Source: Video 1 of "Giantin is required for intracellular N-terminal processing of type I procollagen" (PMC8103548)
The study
The authors use zebrafish mutants and cultured cells lacking giantin, a large coiled-coil protein of the Golgi membrane, to ask how giantin affects the making, transport and processing of type I collagen.

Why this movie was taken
It is the wild-type example for a transport assay also run in giantin knockout cells. A human hTERT-RPE1 cell stably expresses procollagen pro-α1(I) tagged with GFP and a streptavidin-binding peptide (GFP-COL1A1, green). It is transiently transfected with a streptavidin hook that holds the procollagen in the ER, and with mCherry-sialyltransferase (magenta), a Golgi label. At time 0, before the first frame shown, biotin was added to free the procollagen from the hook, and ascorbic acid to promote its folding. Live confocal imaging at 37°C, single plane, one frame every 20 s; one panel, cropped to the relevant period. The printed clock (min:s after addition) runs from 01:10 to 37:30. Scale bar 10 µm.

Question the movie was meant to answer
After release from the ER hook, how does the distribution of procollagen change over time relative to the Golgi label in a wild-type cell?

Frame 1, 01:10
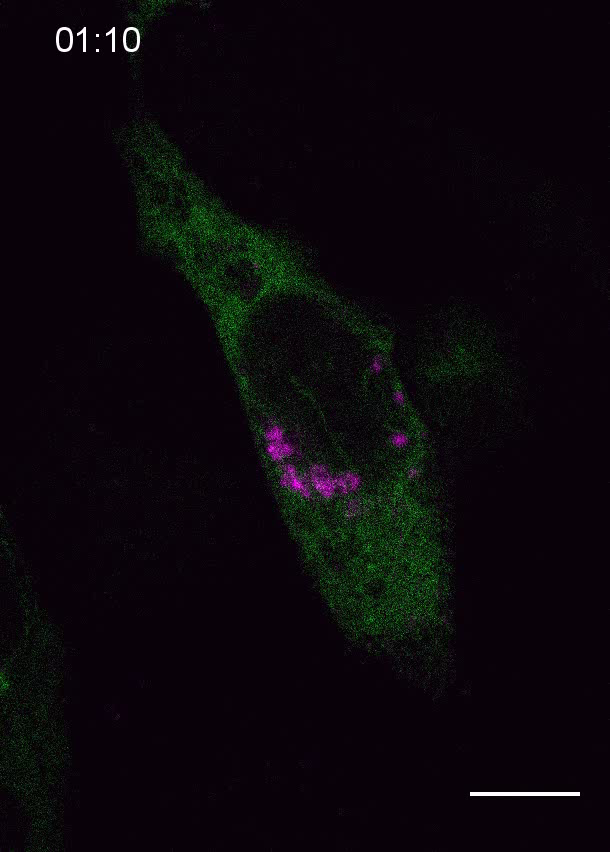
This RPE1 cell is a secretory cell whose procollagen is about to be sent from the ER to the Golgi as a synchronised wave. Pro-α1(I) chains normally assemble in the ER with pro-α2(I) into a triple helix, which ascorbate supports because prolyl hydroxylases need it. The roughly 300 nm rod then leaves through COPII-dependent exit sites, crosses the Golgi and is secreted. How so long a cargo makes the ER-to-Golgi step, in large carriers or by a short-range route close to the Golgi, is still debated. Biotin outcompetes the streptavidin-binding peptide for the hook, so the timing and place of GFP-COL1A1's arrival at sialyltransferase-marked trans-Golgi membranes can be followed.

At 01:10 the cargo is still in the ER. GFP-COL1A1 fills the cytoplasm as a fine, diffuse meshwork and is largely excluded from the nucleus; the thin line crossing the nucleus is probably a fold of nuclear envelope, which is continuous with the ER. Sialyltransferase marks a clustered Golgi against one end of the nucleus, with a few separate elements along its flank, which may join the ribbon outside this single plane. GFP-COL1A1 is not enriched there, and no distinct cargo puncta stand out, so release has not yet produced visible export.

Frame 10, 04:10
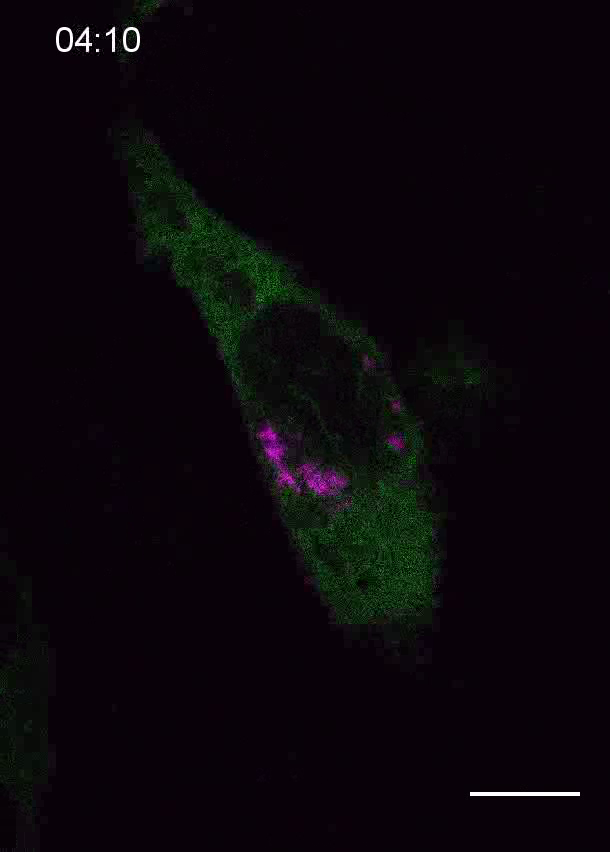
The procollagen is still in the ER four minutes after biotin. GFP-COL1A1 remains spread through the cytoplasm and continues to trace the line across the nucleus, with no build-up on the sialyltransferase-marked Golgi. Image compression has smoothed the fine ER texture by 04:10, so small or faint export carriers could be missed, but a bulk shift of cargo would not be.

The lag does not yet say which step is slow. Biotin must first enter the cell, and the start of release with biotin varies between cells in other experiments (PMC12708715); after unhooking, the chains may still need ascorbate-dependent prolyl hydroxylation and trimer folding, then capture at COPII exit sites.

The main Golgi cluster keeps its place beside the nucleus and changes outline only slightly. The separate elements on the nuclear flank are looser: the one farthest from the cluster drifts about 2 µm away from its neighbour by 02:30 and then partly returns, while the other two hardly move. Sialyltransferase in a faint fourth spot, where the flank meets the broad cytoplasm, fades by about 03:10, perhaps because it leaves this plane.

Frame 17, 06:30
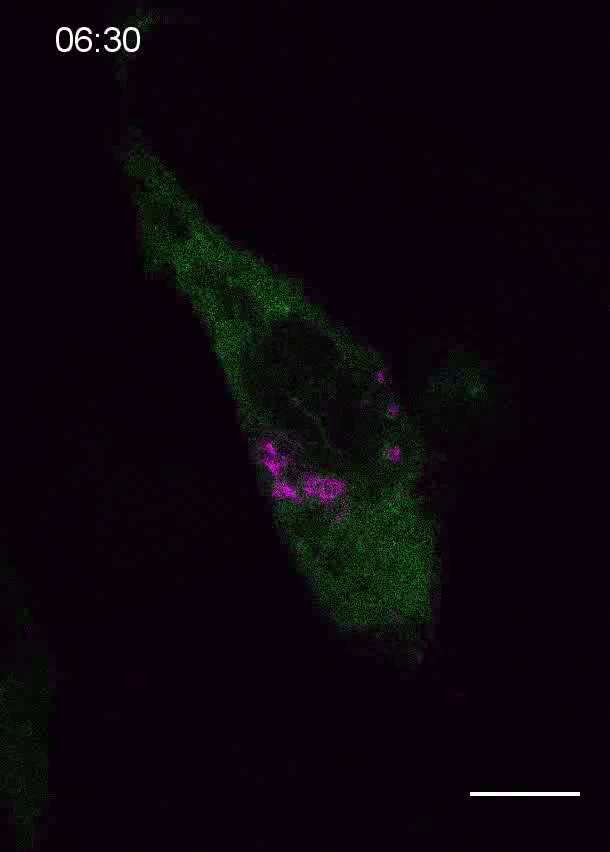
Procollagen has still not left the ER in bulk at 06:30. GFP-COL1A1 stays spread through the cytoplasm and along the line across the nucleus, and it has not concentrated on the sialyltransferase-marked Golgi or in clear, persistent puncta. Slow biotin entry, chain folding or capture at exit sites could each hold it there, and these frames cannot separate them.

The Golgi is remodelling while it waits for cargo. The separate element farthest from the main cluster drifts outward again until about 05:10, then reverses along the nuclear flank toward its neighbour, roughly halving a gap of 6–7 µm without fusing. That return averages about 40 nm per second, far slower than a continuous dynein run, so with the back-and-forth path it probably reflects intermittent transport or a loosely tethered membrane shifting. The compact part of the main cluster now shows small gaps, perhaps spaces between cisternae, but compression makes that uncertain.

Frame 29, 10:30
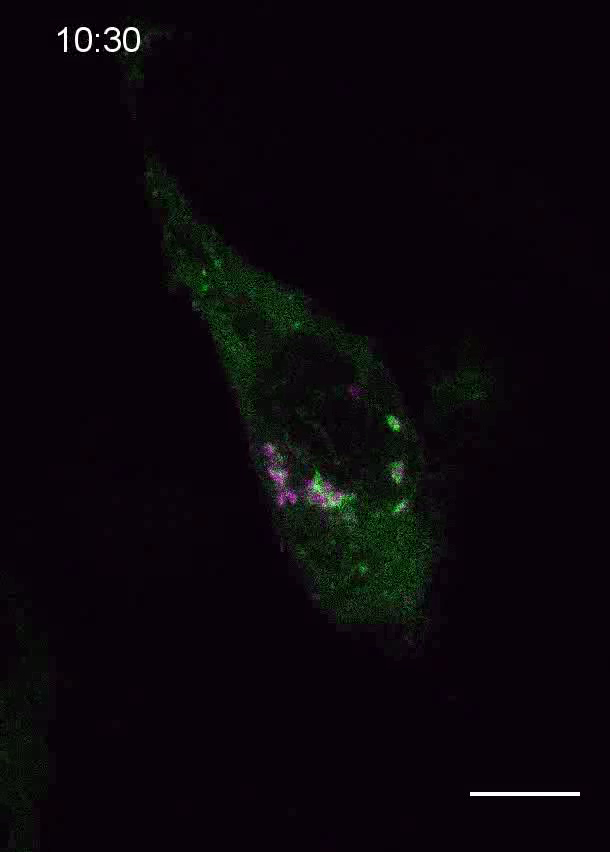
Procollagen is now leaving the ER and entering the Golgi, ending the lag. From about 07:10, small GFP-COL1A1 puncta appear on both sides of the nucleus, probably cargo gathering at ER exit sites or in early carriers. Cargo builds up beside the separate Golgi elements on the nuclear flank from 07:10–07:30, and the compact part of the main cluster follows within about a minute, from 07:50–08:10. The part along the cell edge starts later, by about 09:10, and is still much dimmer at 10:30. From about 09:30 the compact part carries a cargo-rich point toward the nucleus, where the line across the nucleus meets it.

GFP-COL1A1 first sits beside sialyltransferase and only partly overlaps it, as expected if cargo enters cis membranes before reaching the trans side. One faint sialyltransferase element, probably the one that was farthest out on the flank, slips inward to overlie the nucleus at about 06:50–07:10 and gains no visible cargo, so loading is not uniform.

Much procollagen remains in the ER. No stream of large carriers is visible, which fits short-range transfer near the Golgi, but 20 s sampling in one plane could miss fast carriers.

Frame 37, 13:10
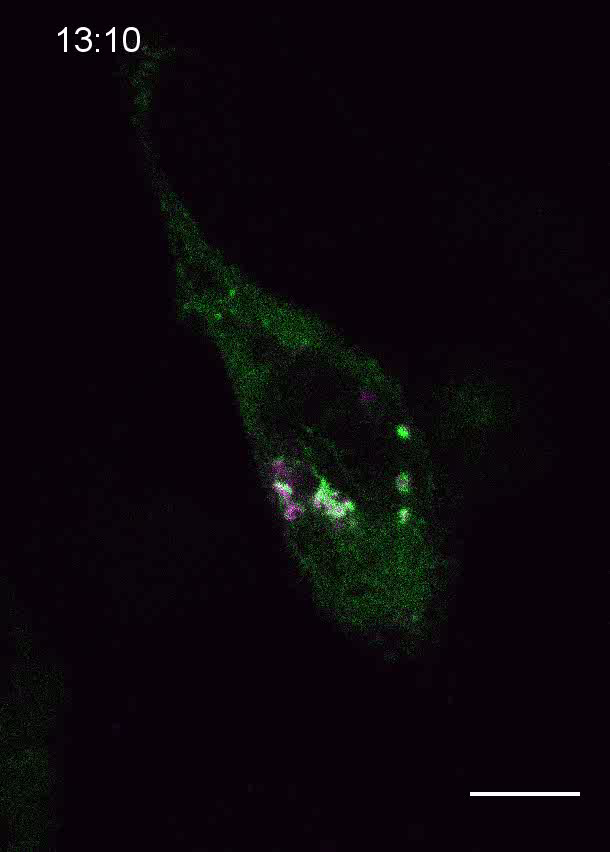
Procollagen is still loading into the Golgi and now shares much of the sialyltransferase-marked territory. In the compact part of the main cluster, GFP-COL1A1 brightens around the Golgi marker by about 11:50, and by 13:10 the two overlap broadly. Cargo has probably moved from cis entry membranes toward the trans side, through cisternal maturation or spread along the ribbon. Confocal resolution cannot separate stacked cisternae, however, and brighter cargo alone would increase apparent overlap.

Loading stays uneven. The part along the cell edge fills later, its middle brightening by 12:50–13:10 while its ends stay poor in cargo. On the nuclear flank, the farthest element is now dominated by GFP-COL1A1, whereas the other two contain both labels. The sialyltransferase element over the nucleus still gains none.

The ER keeps substantial cargo, and small puncta remain in the cell's narrow arm, so supply continues. No clear post-Golgi carriers are visible yet.

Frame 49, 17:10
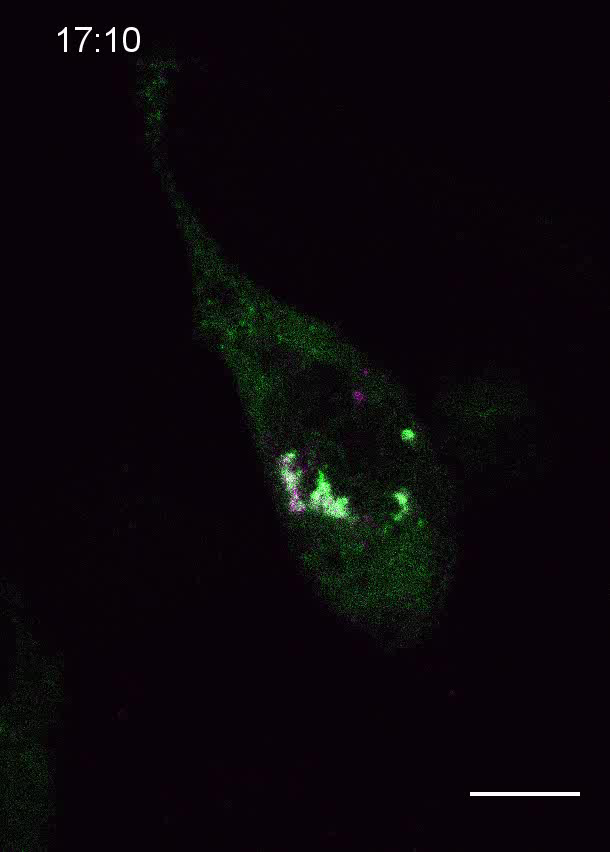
Procollagen is filling the remaining Golgi membranes, and late-loading regions are catching up. GFP-COL1A1 spreads through the part along the cell edge, reaching its nuclear-side end by about 15:50. By 17:10 most of it overlaps sialyltransferase, with the opposite end still poorer in cargo. The compact part is now so bright with cargo that it partly masks the Golgi marker, probably because arrival still exceeds exit.

On the nuclear flank, the two elements nearer the main cluster close a gap of about 3 µm and form one curved, cargo-rich structure by 17:10. They may have fused or only become tethered, which this resolution cannot tell. The farthest element stays separate and dominated by GFP-COL1A1, while the sialyltransferase elements over the nucleus remain without visible cargo.

The ER still holds procollagen. A few GFP-COL1A1 puncta without obvious sialyltransferase lie beside the joined elements at 17:10; they could be incoming or departing carriers, so they do not establish Golgi exit.

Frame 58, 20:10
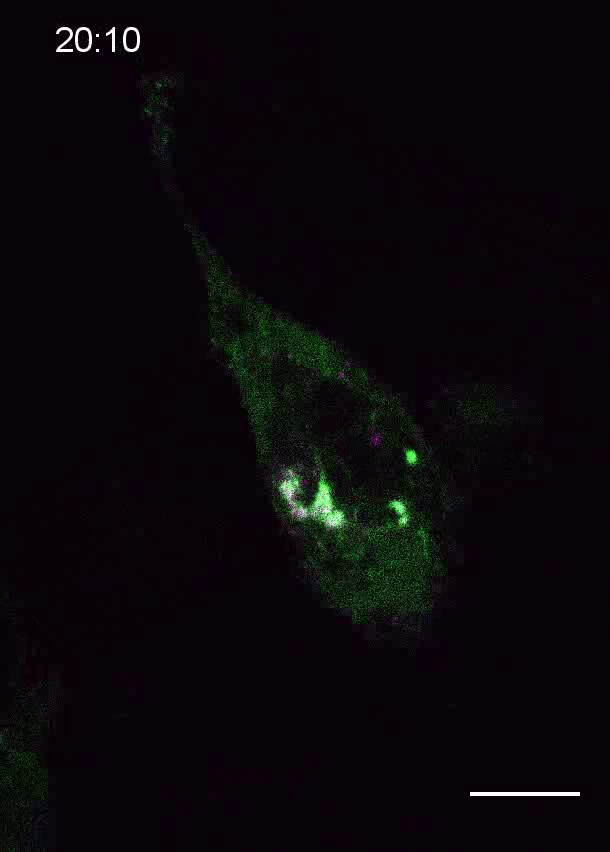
Procollagen stays concentrated in the Golgi, where loading and exit seem to be approaching balance: cargo in the main cluster, which climbed until about 17:10, now holds roughly level. GFP-COL1A1 overlaps sialyltransferase more evenly through the part along the cell edge, whose cargo-poor end now carries both labels. That end and the compact part nearly meet by 20:10, perhaps as ribbon membranes link or shift into this plane. The cargo-rich point on the compact part, present since loading began, narrows and gains a thin tip toward the nucleus, either a Golgi tubule or overlap with the cargo-bearing nuclear fold.

The separate elements keep moving. The farthest cargo-rich one shifts about 2 µm toward the joined pair, which stays curved. The sialyltransferase element over the nucleus moves about 4 µm the same way, half of it by 17:50, yet still gains no visible cargo. The whole cell is also drawing in: its tapered arm has thinned to a strand, and its outline in this plane is about a third smaller than at 01:10, so part of this shift may be whole-cell movement.

The ER still holds cargo. Small puncta come and go, and a faint GFP-COL1A1 streak appears beyond the joined pair, but neither can be traced out of the Golgi, so secretion remains undemonstrated.

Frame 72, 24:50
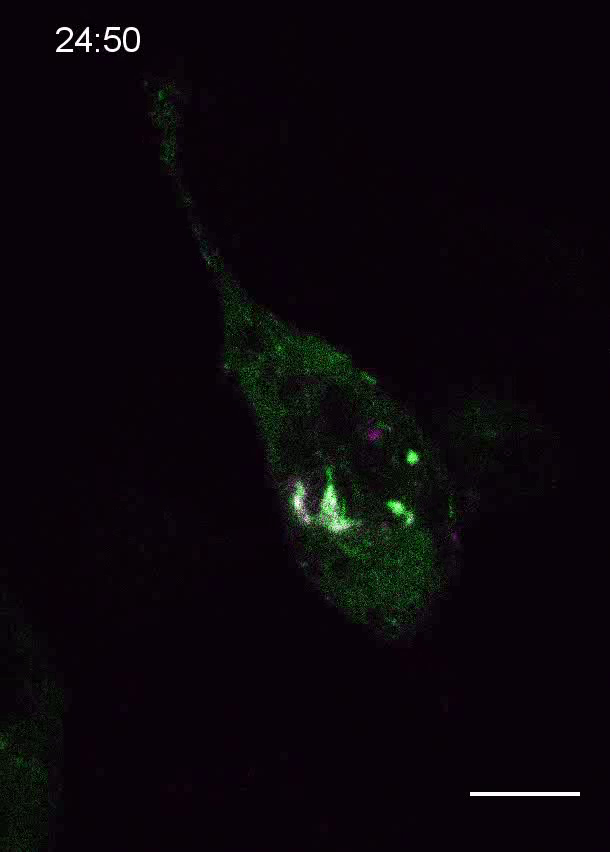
Procollagen is probably now leaving the Golgi, while the ER still supplies cargo. Isolated GFP-COL1A1 streaks appear between the joined elements and the cell edge at 20:30 and at the margin of the cell's broad end from 20:50. By 24:10, thin tubules extend from the joined elements in both directions, and a curved streak 2–3 µm long lies beside the cell-edge part of the Golgi. At 24:50 these have gone, but new streaks lie along the margin on the nuclear-flank side.

Most streaks lack visible sialyltransferase, as expected of tubular post-Golgi carriers that leave resident enzymes behind. Sampling every 20 s cannot trace one from Golgi to surface, so incoming carriers or peripheral ER tubules remain possible, and fusion is not shown.

The compact part's point lengthens into a thin process with a swollen tip, favouring a Golgi tubule over the nuclear fold. The joined elements stretch slightly, probably under pull along microtubules. Cargo in the main cluster has stopped rising and slips by less than a tenth after 22:30, so loss now about matches arrival, while the joined pair is still gaining. Streaks pass near the sialyltransferase element over the nucleus, but it still does not fill.

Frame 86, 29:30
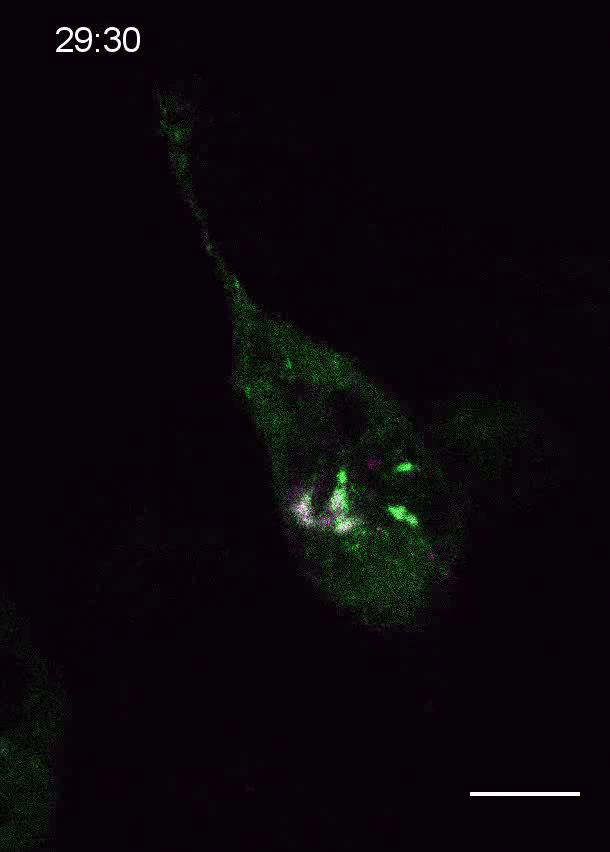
Procollagen now leaves the main Golgi cluster faster than it arrives. GFP-COL1A1 over its sialyltransferase-marked membranes is about a fifth below its level near 22:30, while sialyltransferase there changes little and cargo in the joined pair holds steady. Bleaching or a focus shift alone would not easily give that pattern, and the joined pair gains too little to account for the loss, so net exit is likely.

Streaks without obvious sialyltransferase recur. The farthest element extends a thin tubule toward the joined pair at 25:50–26:30, and streaks up to about 4 µm long lie between that element and the nearby edge at 26:50–27:50. A short tubule projects from it at 28:30, and by 28:50 a separate streak lies just beyond it, as if a tubule had been drawn out and cut. Views 20 s apart cannot prove this is one membrane, and no streak is traced to fusion.

The process on the compact part shortens and thickens as cargo collects at its tip; by 29:30 this is a bright knob on a narrow neck, with little visible sialyltransferase. It may be a carrier forming, but it has not detached. From about 27:10, a sialyltransferase-containing bridge spans the cluster's two parts, consistent with ribbon linking.

The farthest element elongates at 29:30. The sialyltransferase element over the nucleus moves about 2.5 µm toward the main Golgi, mostly at 28:30–29:10, still unfilled. The ER retains cargo.

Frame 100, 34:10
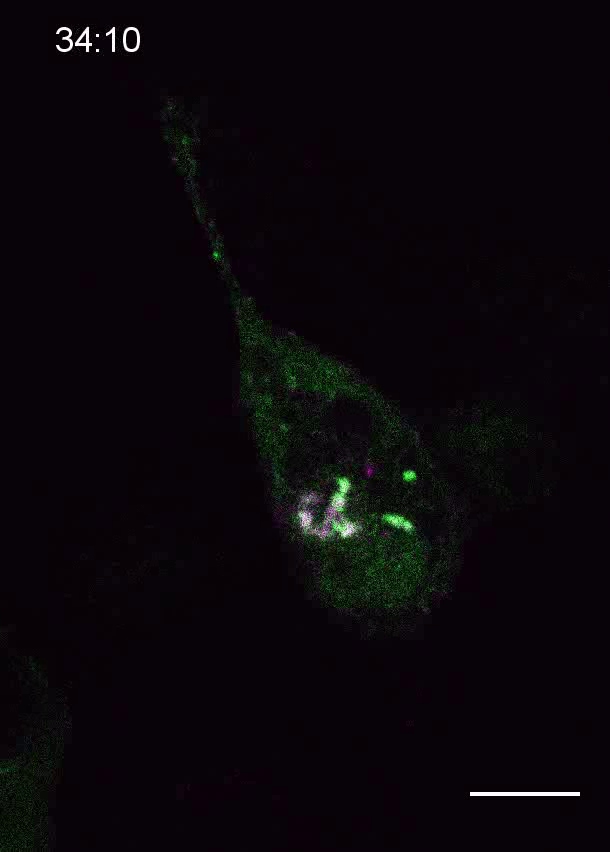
Procollagen is still probably being exported, while cargo and sialyltransferase stay unevenly shared within the Golgi. Elongated GFP-COL1A1 streaks line the margin of the cell's broad end and the adjacent side at 31:10 but are gone by 31:50, as expected of a brief burst of peripheral carriers. Neither their origin nor fusion is visible, so they could have moved out of plane. Cargo in the main cluster changes little over these minutes, so exit and arrival may again be close to balance.

The cargo-rich knob on the compact part has not detached. Its neck is already beaded by 30:10 and thickens by 31:50, which weakens the idea of a single carrier about to bud and favours a Golgi extension in which cargo is sorted or held. Sialyltransferase-rich stretches lie between cargo-rich patches, and the cell-edge part curves into an open ring with patchy cargo, perhaps through local emptying. These are local contrasts: across the cluster as a whole the two labels still overlap strongly.

The farthest element rounds up to just over 1 µm by 32:30, and the joined pair smooths into a curved rod, so tension on them may have relaxed. A punctum in the cell's arm barely moves from 30:10 onward, resembling an exit site or stalled carrier. The ER retains cargo, and the sialyltransferase element over the nucleus compacts but stays unfilled.

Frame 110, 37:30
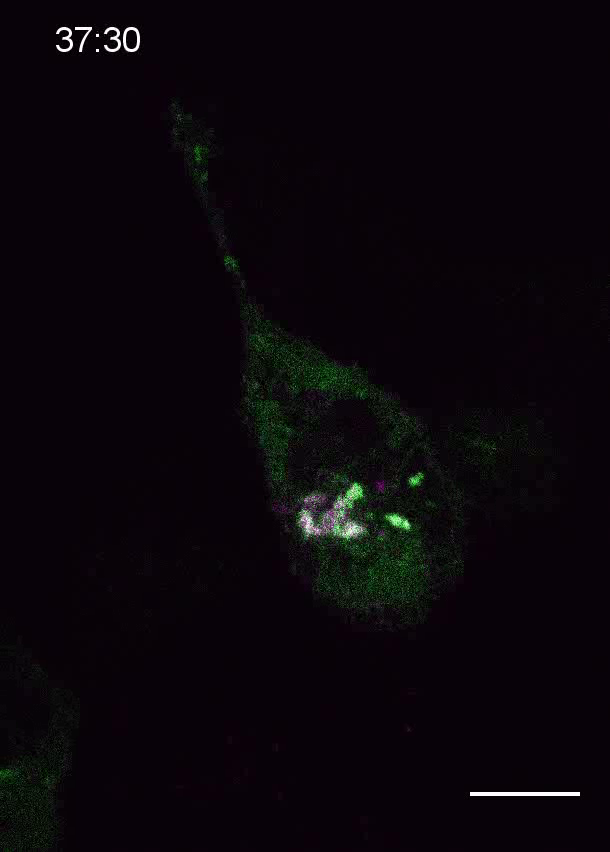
Procollagen remains concentrated in the Golgi at the end of the movie, though the main cluster has thinned, and the ER still holds a clear pool, so release is synchronised but incomplete. Cargo over the cluster's sialyltransferase falls by roughly another tenth after 34:10, to about a quarter below its peak, while the joined pair dims only slightly. The cargo-rich knob on the compact part leans toward the nuclear flank without detaching, and sialyltransferase reaches along its neck by 37:30. As the knob has stayed attached for at least eight minutes, it is better explained as a Golgi extension with a cargo-enriched end than as an imminent carrier.

Peripheral traffic looks sparser: a punctum at the margin of the broad end at 34:50 is soon gone, though carriers may pass outside the plane. The arm's punctum moves with the arm itself, favouring a tethered site. The joined pair shortens slightly, from about 3 to 2.5 µm, and the farthest element elongates again; neither shows that cargo has left.

Overall, GFP-COL1A1 goes from diffuse ER to the Golgi, overlaps sialyltransferase, and then partly drains from the main cluster while a few patches hold more cargo than enzyme. The cell has meanwhile drawn in to about 60% of its starting area in this plane, so a bright ER does not mean the ER pool is undiminished. Recurrent streaks and the Golgi loss suggest export, but secretion is not directly shown.

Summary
This RPE1 cell folds procollagen in the ER and passes it to the Golgi. Biotin and ascorbate turn that steady flow into a visible wave. GFP-COL1A1 stays in the ER until at least 06:30; biotin entry, chain folding or capture at exit sites could set that lag, and the movie cannot separate them. Puncta appear from about 07:10. Cargo builds up at the separate Golgi elements on the nuclear flank from 07:10–07:30, in the compact part of the main cluster from about 08:00, and in the cell-edge part by about 09:10. It first lies beside sialyltransferase, overlaps it broadly in the compact part by 13:10, and fills most of the cell-edge part by 17:10, as expected of cis-to-trans progress. Golgi cargo then holds level until about 22:30. From 20:30, streaks without visible sialyltransferase suggest tubular export carriers, and cargo in the main cluster falls by about a quarter by the end, while sialyltransferase does not. The Golgi keeps remodelling, and the cell draws in to about 60% of its starting area in this plane. The ER still holds procollagen at the end, so release is incomplete, or new synthesis is replacing what leaves.

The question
The movie answers the question clearly for ER-to-Golgi transport and partly for later steps. Procollagen is spread through the ER, away from the Golgi label, at 01:10. It only partly overlaps sialyltransferase at 10:30, overlaps much of it at 13:10–17:10, and stays strongly overlapping to the end, with a few cargo-rich patches such as the knob. The late change is mainly loss of cargo relative to the Golgi label. A substantial ER pool remains throughout. That loss and the streaks make Golgi exit likely, but no streak is traced from the Golgi to fusion, so secretion is not shown. One plane every 20 s cannot resolve cisternae or exclude fast carriers. The companion movie of a giantin knockout cell also shows cargo filling the Golgi, but starting near 15 min; one cell of each kind cannot show whether giantin causes the difference.

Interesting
1. A sialyltransferase element, probably the one first farthest out on the flank, moves over the nucleus at about 06:50–07:10, just as its neighbours begin to load, and never visibly fills. It may lack nearby exit sites or be a non-Golgi compartment; the knockout cell also keeps some dim sialyltransferase structures, away from its main Golgi, without cargo. I am confident it stays unfilled in this plane, but unsure why. Volume imaging with Sec31, GM130 and endosomal markers would test this.

2. The farthest cargo-bearing flank element becomes dominated by cargo by 13:10 and stays so. Its enzymes may have been retrieved, or it may be an ER–Golgi intermediate formed beside the original element. Confidence is moderate, because bright cargo can mask the marker and tracking is imperfect. Separate-channel intensities with ERGIC-53 and cis and trans markers would distinguish these.

3. The compact part carries a cargo-rich point from about 09:30, which becomes a thin process by 24:50 and a knob by about 28:00 that stays attached for nearly ten minutes. It could be a sorting domain or a distended cisternal rim holding rigid procollagen. Confidence that it persists is high, but its function is a guess. Correlative electron microscopy, photobleaching and a smaller cargo released the same way would test this.

